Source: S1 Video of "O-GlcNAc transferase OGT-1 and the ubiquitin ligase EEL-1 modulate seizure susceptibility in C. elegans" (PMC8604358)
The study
The authors give a brief electric shock to young adult worms in liquid, film their movement, and compare wild type with worms lacking the glycosyltransferase OGT-1, the ubiquitin ligase EEL-1, or both, to test what these proteins do in the motor circuit.

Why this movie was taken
It shows the method and an example of raw data. It opens with the experimental setup (labelled "Experimental Setup"), followed by annotated footage of wild-type (N2) worms. Five worms lie in a clear plastic tube of M9 saline, with a copper electrode in each end, about 1 cm apart. Plain dissecting-microscope video, no fluorescent marker; on-screen annotations were added by the authors. In the protocol, worms spend 30 min in the tube, are filmed for 10 s before a 3 s, 47 V shock, and for up to 5 min after it. No scale bar is mentioned; the footage may be edited, so movie time may not equal real time.

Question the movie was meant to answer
How do wild-type worms move before and after the shock, and does each worm's movement change, in what way and for how long?

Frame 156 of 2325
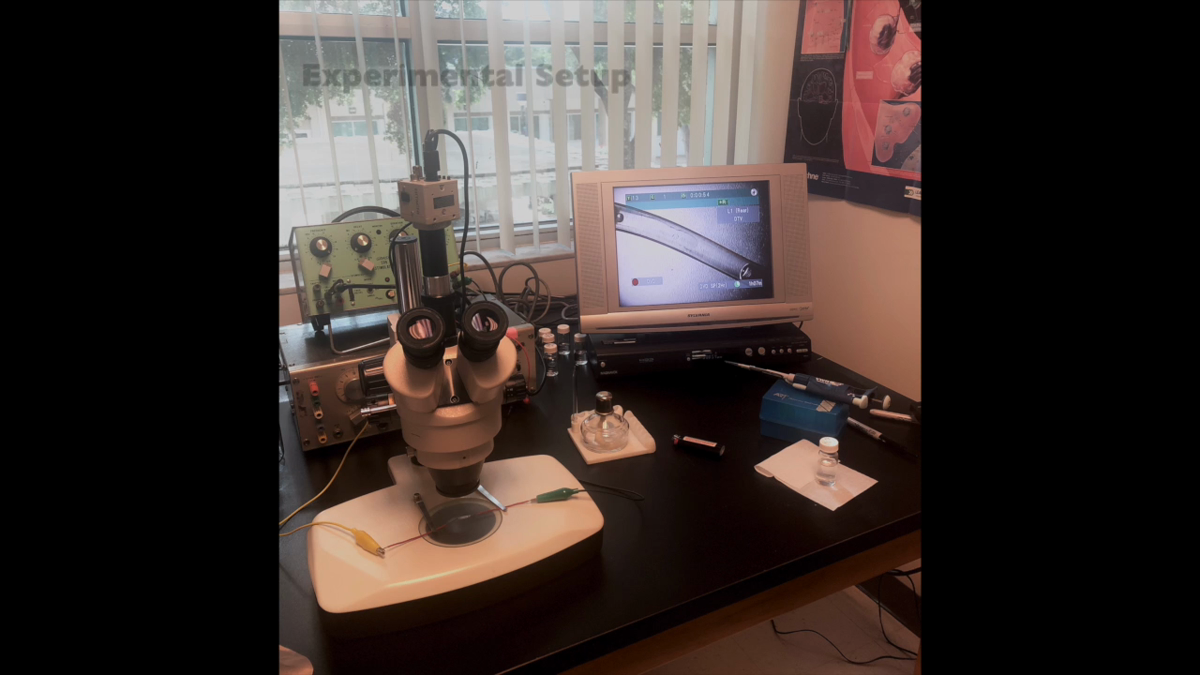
The system is the motor circuit of young adult *C. elegans*. In liquid, a worm swims by thrashing. Excitatory cholinergic motor neurons contract body-wall muscle on one side, while GABAergic neurons, driven by those same cholinergic cells, relax the opposite side. Alternating this pattern between dorsal and ventral muscle bends the body back and forth, so each visible bend reads out the balance of excitation and inhibition.

The shock tests how that balance holds and recovers. Current through the saline should depolarize neurons, and perhaps muscle directly, across the whole animal at once. In earlier electroshock work, worms convulsed or stiffened and then resumed swimming, and weaker GABA signalling slowed recovery. OGT-1, which attaches O-GlcNAc to proteins, and EEL-1, a ubiquitin ligase known from other work to support GABA transmission, could plausibly tune this recovery; the wild-type worms here supply the reference.

No worm behaviour can be read yet, because this is a view of the apparatus. The tube lies on the microscope stage, clipped at both ends to leads that presumably run to the stimulator behind, so any worms inside would lie in the current path. The monitor shows the magnified tube, but neither individual worms nor their posture can be resolved, so baseline thrashing remains to be seen.

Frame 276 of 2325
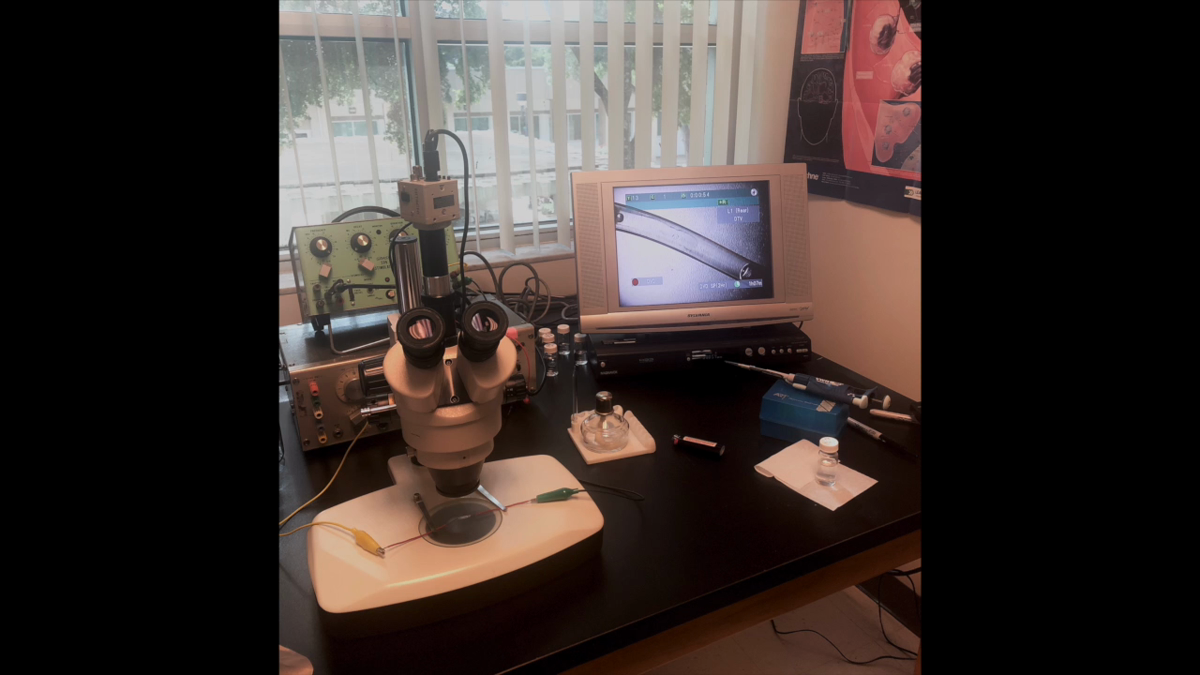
The worms' motor circuit gives no readout over this interval: the view is still the apparatus, apparently a still photograph, and only the title has come and gone. The unchanging tube on the monitor therefore does not mean the worms were motionless, and nothing here shows whether current was flowing.

The layout does bear on what the shock can do. With an electrode in each end, the current must run along the saline column, so all five worms should meet it within the same few seconds. How strongly each neuron or muscle is polarized probably depends on how the worm lies relative to the field, and a thrashing worm keeps changing that angle. Some worm-to-worm variation in response could thus arise from posture at shock onset, even among genetically identical N2 animals, so each worm's own pre-shock swimming is its best reference.

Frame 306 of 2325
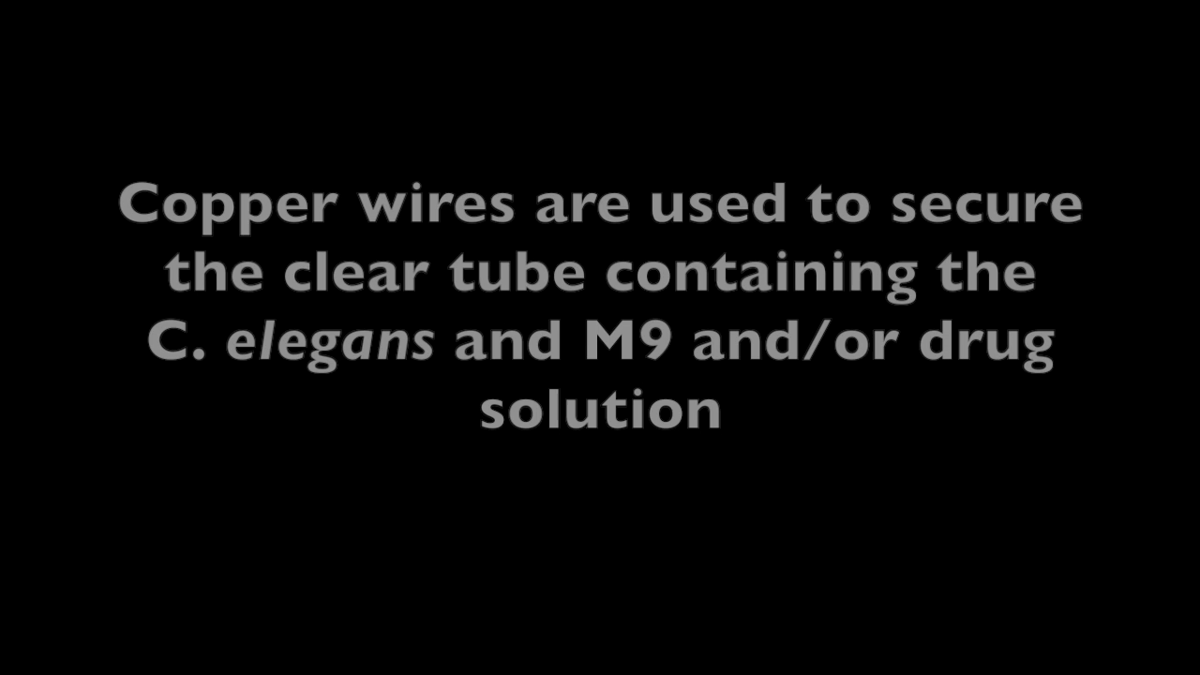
The worms still give no readout, since this interval holds only a caption, but it defines their surroundings: they are enclosed in M9, "and/or drug solution", between copper wires that close the tube and, per the protocol, also deliver the current. M9 is a salty buffer without food, so it keeps worms swimming rather than crawling and conducts well. Much of the current probably passes around each worm, because the cuticle is a poor conductor, and only part of the field reaches its neurons and muscles.

The drug option matters because the cuticle also slows drug entry; the 30 min in the tube would give a compound time to be swallowed or to diffuse in. In earlier work, the GABA receptor blocker PTZ slowed recovery from shock in wild-type worms, whereas antiepileptic drugs sped it in worms with weak GABA signalling but made no difference to wild type [PMC5036823]. The caption describes the general method and does not show that these N2 worms received a drug.

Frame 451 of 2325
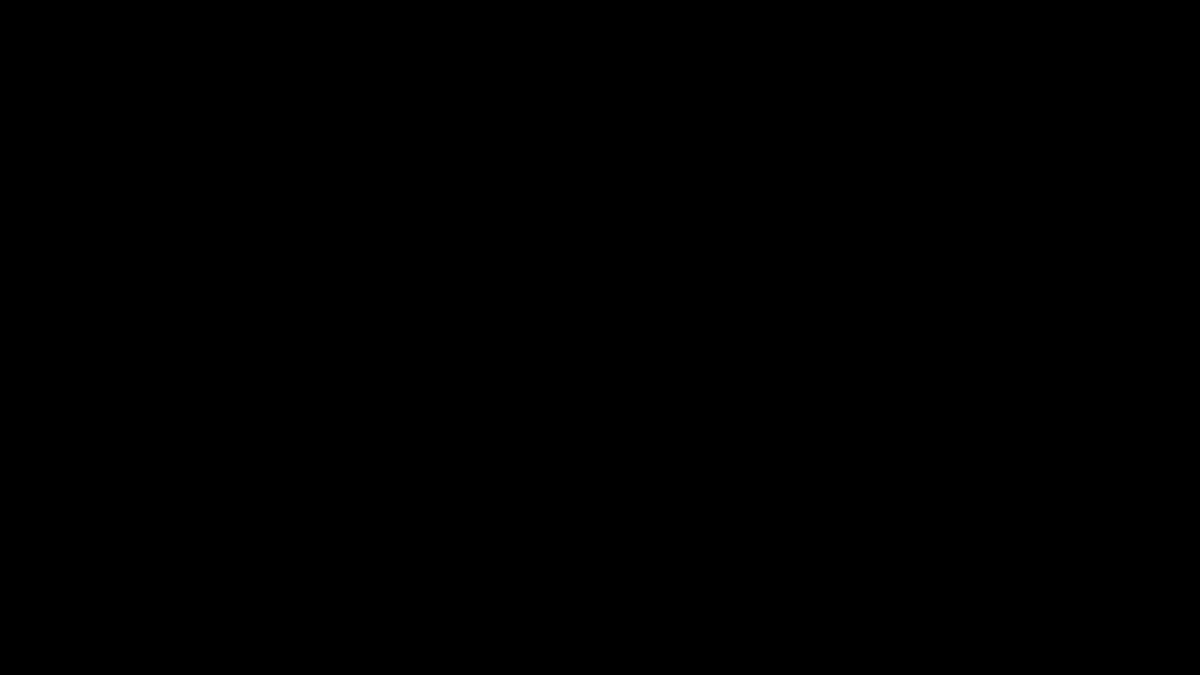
The worms' motor circuit again gives no readout: the caption finishes and the screen goes blank, with no animal in view. The blank is an editing transition, so it marks neither the shock nor a pause in swimming, and it cannot be counted as part of the 30 min in the tube or the 10 s baseline.

When the worms do appear, they should already have spent that half hour in M9, so their first visible bends will report a circuit settled into swimming rather than one reacting to transfer. Worms in liquid, in other work, can alternate bouts of swimming with spontaneous quiescence, usually after longer than this. A worm that is still before the shock would therefore not necessarily be impaired, and only a change that begins with the current could reasonably be attributed to it.

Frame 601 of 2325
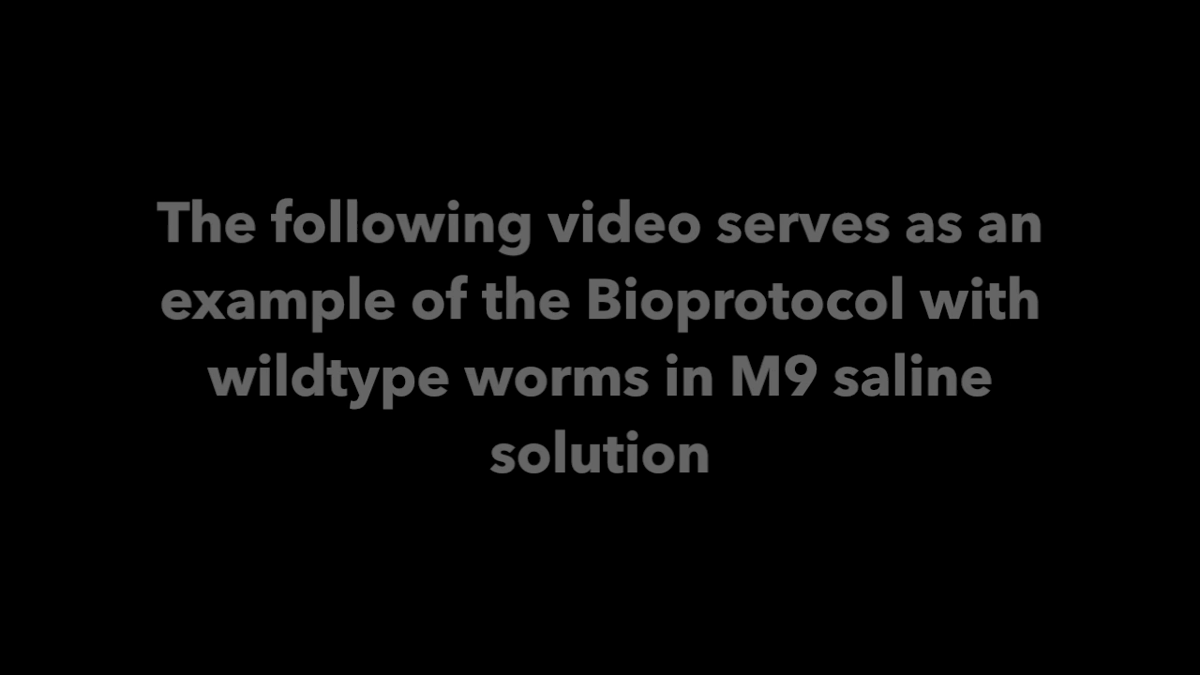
The worms' motor circuit still gives no readout, since only a labelled still of the apparatus and a caption appear, but both narrow what the footage can test. The caption specifies wild-type worms in M9 saline, so these animals should have OGT-1, EEL-1 and GABA signalling intact, with no drug indicated.

The worms are marked between a plus and a minus electrode, so the field has a direction. An external field generally depolarizes the part of a cell facing the negative electrode and hyperpolarizes the part facing the positive one, so my first note's uniform depolarization was too simple. Long neuronal processes and muscle cells would probably be excited at some sites and suppressed at others, depending on the worm's orientation. In other work, worms in weaker fields swim toward the negative electrode using head sensory neurons. The nominal 47 V across about 1 cm is much stronger and could override that steering by acting directly on motor neurons or muscle.

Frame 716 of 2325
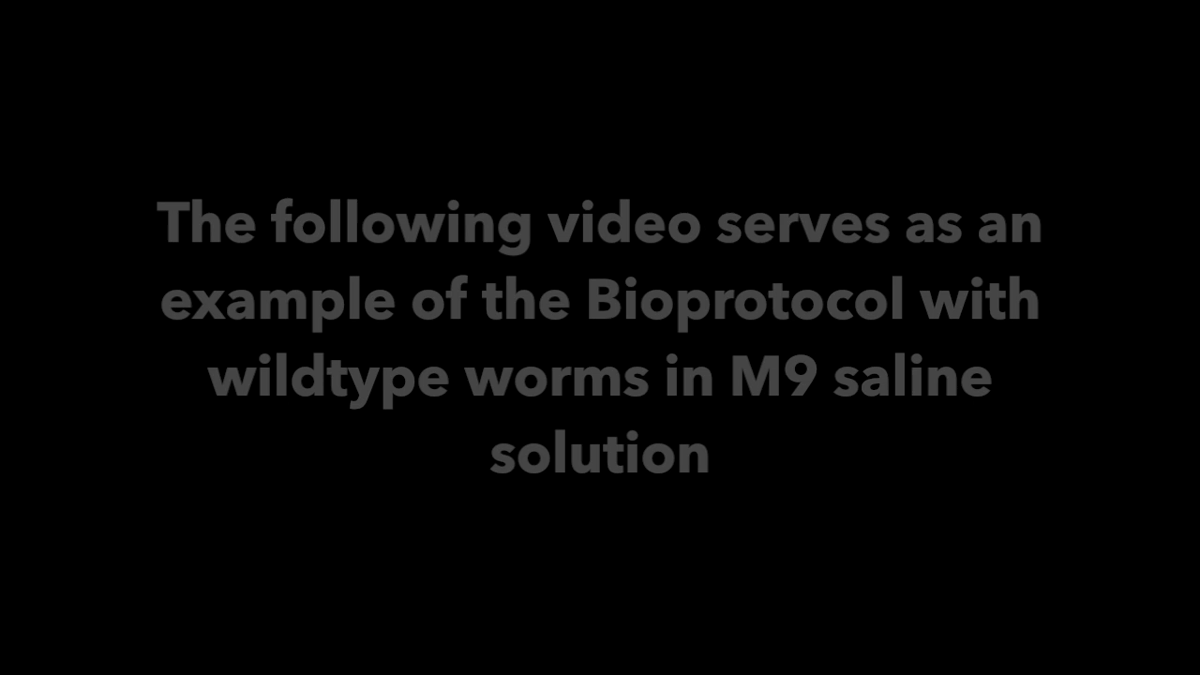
The worms' motor circuit did not visibly change, because no animal is shown: the same caption stays up and then fades, so the baseline is still to come.

What matters next is the posture of any worm that stops. If the current drives excitatory motor neurons or muscle on both sides at once, the body should stiffen and perhaps shorten, because dorsal and ventral muscle contract together. If transmission to muscle fails instead, the worm should go limp and drift. Loss of the rhythm alone could leave it holding a bend. Stopping therefore would not by itself identify the cause, and without a calcium or voltage reporter, posture and the way bending returns would be only indirect clues.

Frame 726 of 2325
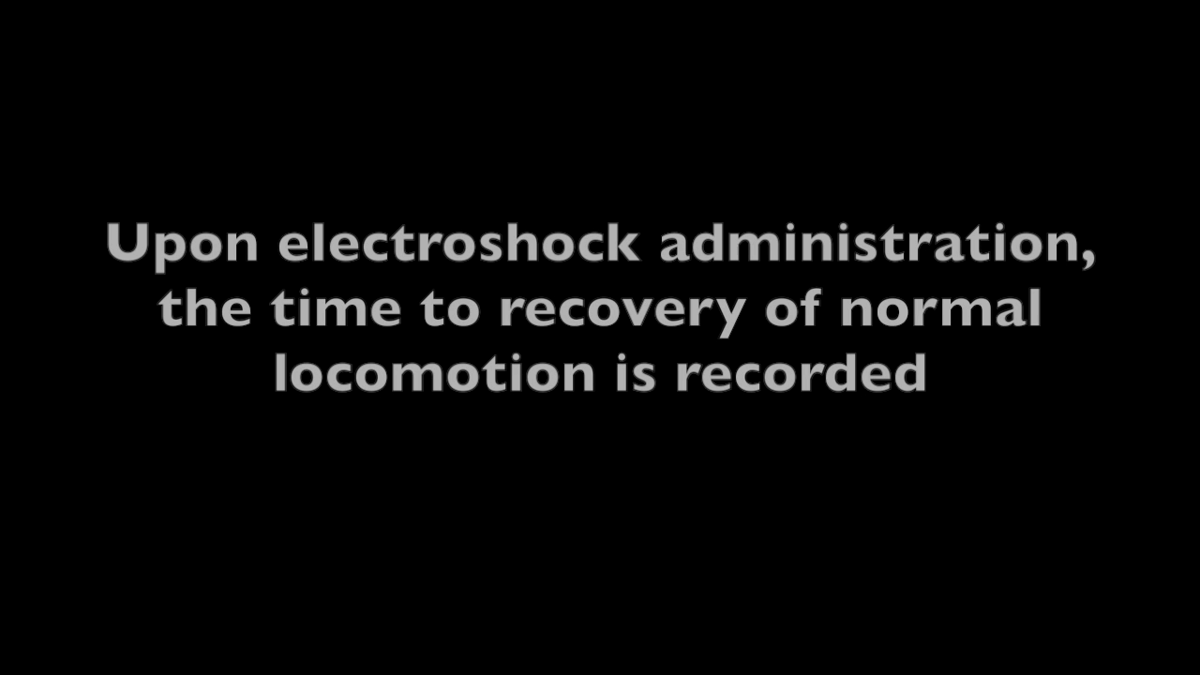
The worms' motor circuit still cannot be read, since one caption simply replaces another, but the new one names the measure: time from shock to "recovery of normal locomotion". It implies that the shock disrupts swimming for a while, which no frame has yet shown.

That time is a whole-animal endpoint. A twitch would need only some muscle to contract, whereas normal swimming needs head-to-tail bends alternating between dorsal and ventral sides. Excitable cells must therefore regain their resting potential, motor neurons must release transmitter in a controlled way, and GABAergic inhibition must again relax the side opposite each contraction. The slowest of these steps probably sets the delay, so a long recovery could reflect excess excitation, weak inhibition or exhausted synapses or muscle. Scattered movements before full swimming would suggest that muscle can contract before the circuit is coordinated.

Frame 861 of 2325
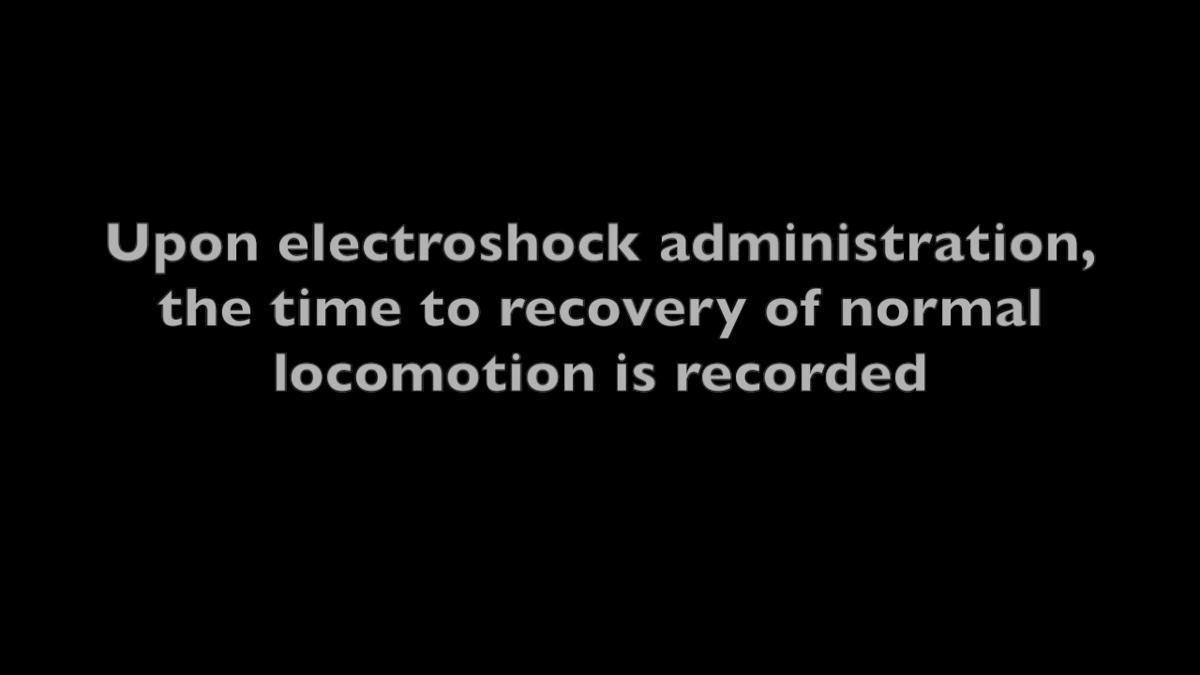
The worms' motor circuit did not visibly change, because the recovery-time caption simply stays up and begins to fade. No shock has been shown, and this stretch of movie is not part of any worm's recovery.

When the footage comes, how long a worm stays disrupted will hint at what limits its recovery. Membranes usually return toward rest within a second or so once a field ends, so a worm that swims again immediately would suggest that the current itself was holding its neurons or muscle out of pattern. A worm still disrupted tens of seconds later would point to slower processes, such as clearing calcium, restoring ion gradients, refilling synaptic vesicle pools, or quieting circuit activity that outlasts the shock. These overlap in time, so the delay could narrow the possibilities but not choose among them, and edited movie time may not give the true delay.

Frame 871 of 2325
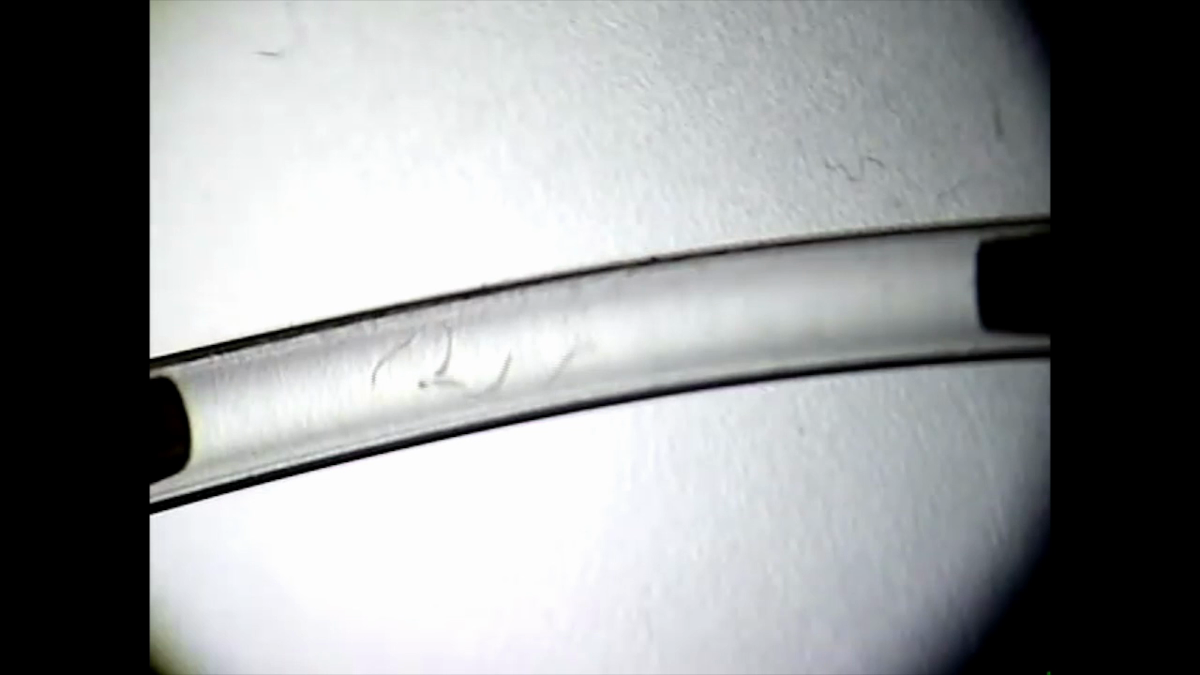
The worms' motor circuit gives its first readout, and it looks like active swimming. Four or five worms lie in the saline between the electrodes, and several change their bend within only three frames, too fast for passive drift and consistent with thrashing. Several bodies form a single shallow arc, the C-shaped bend typical of *C. elegans* swimming in thin liquid, where low resistance lets one long bend span most of the body. Muscle is therefore probably contracting on one side while the other relaxes, though a full alternating cycle is not yet visible.

The worms hold different bends at the same moment, as expected if each animal's circuit runs its own rhythm rather than following a shared drive such as the current. This is probably the pre-shock baseline, but no label confirms it. The worms sit closer to one electrode; where they settled on loading could explain that, so it is not evidence of steering in a field.

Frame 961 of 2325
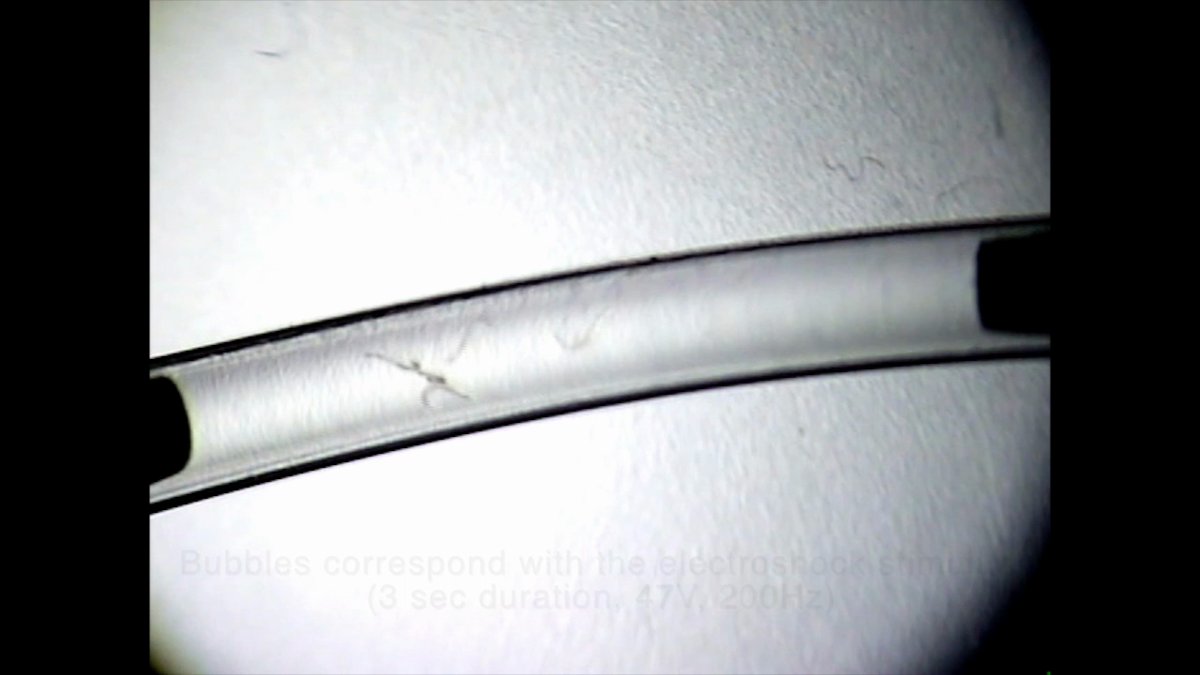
The worms' motor circuit is running its normal swimming rhythm, now seen to alternate. The worm nearest the middle of the tube arches, bends into a U, arches again and returns to a U, with exchanges about eight to twelve frames apart. Dorsal and ventral muscle are therefore probably taking turns contracting, the full cycle missing from my last note, though a body roll could mimic one reversal. The others mostly keep changing posture out of step. The worm nearest the closer electrode, however, keeps a tight hooked coil for about 25 frames before loosening, so a held bend can occur without the shock. Two or more now overlap, so single bodies are harder to follow.

A caption fading in says bubbles mark the shock. Neither electrode shows any yet, so this is very probably baseline; bubbles would report electrolysis, a timing cue independent of behaviour. The caption also gives 200 Hz, so the steady field I assumed is really a pulse train. At one pulse per 5 ms, slow worm muscle probably could not relax between pulses, so excitation could sum into sustained contraction.

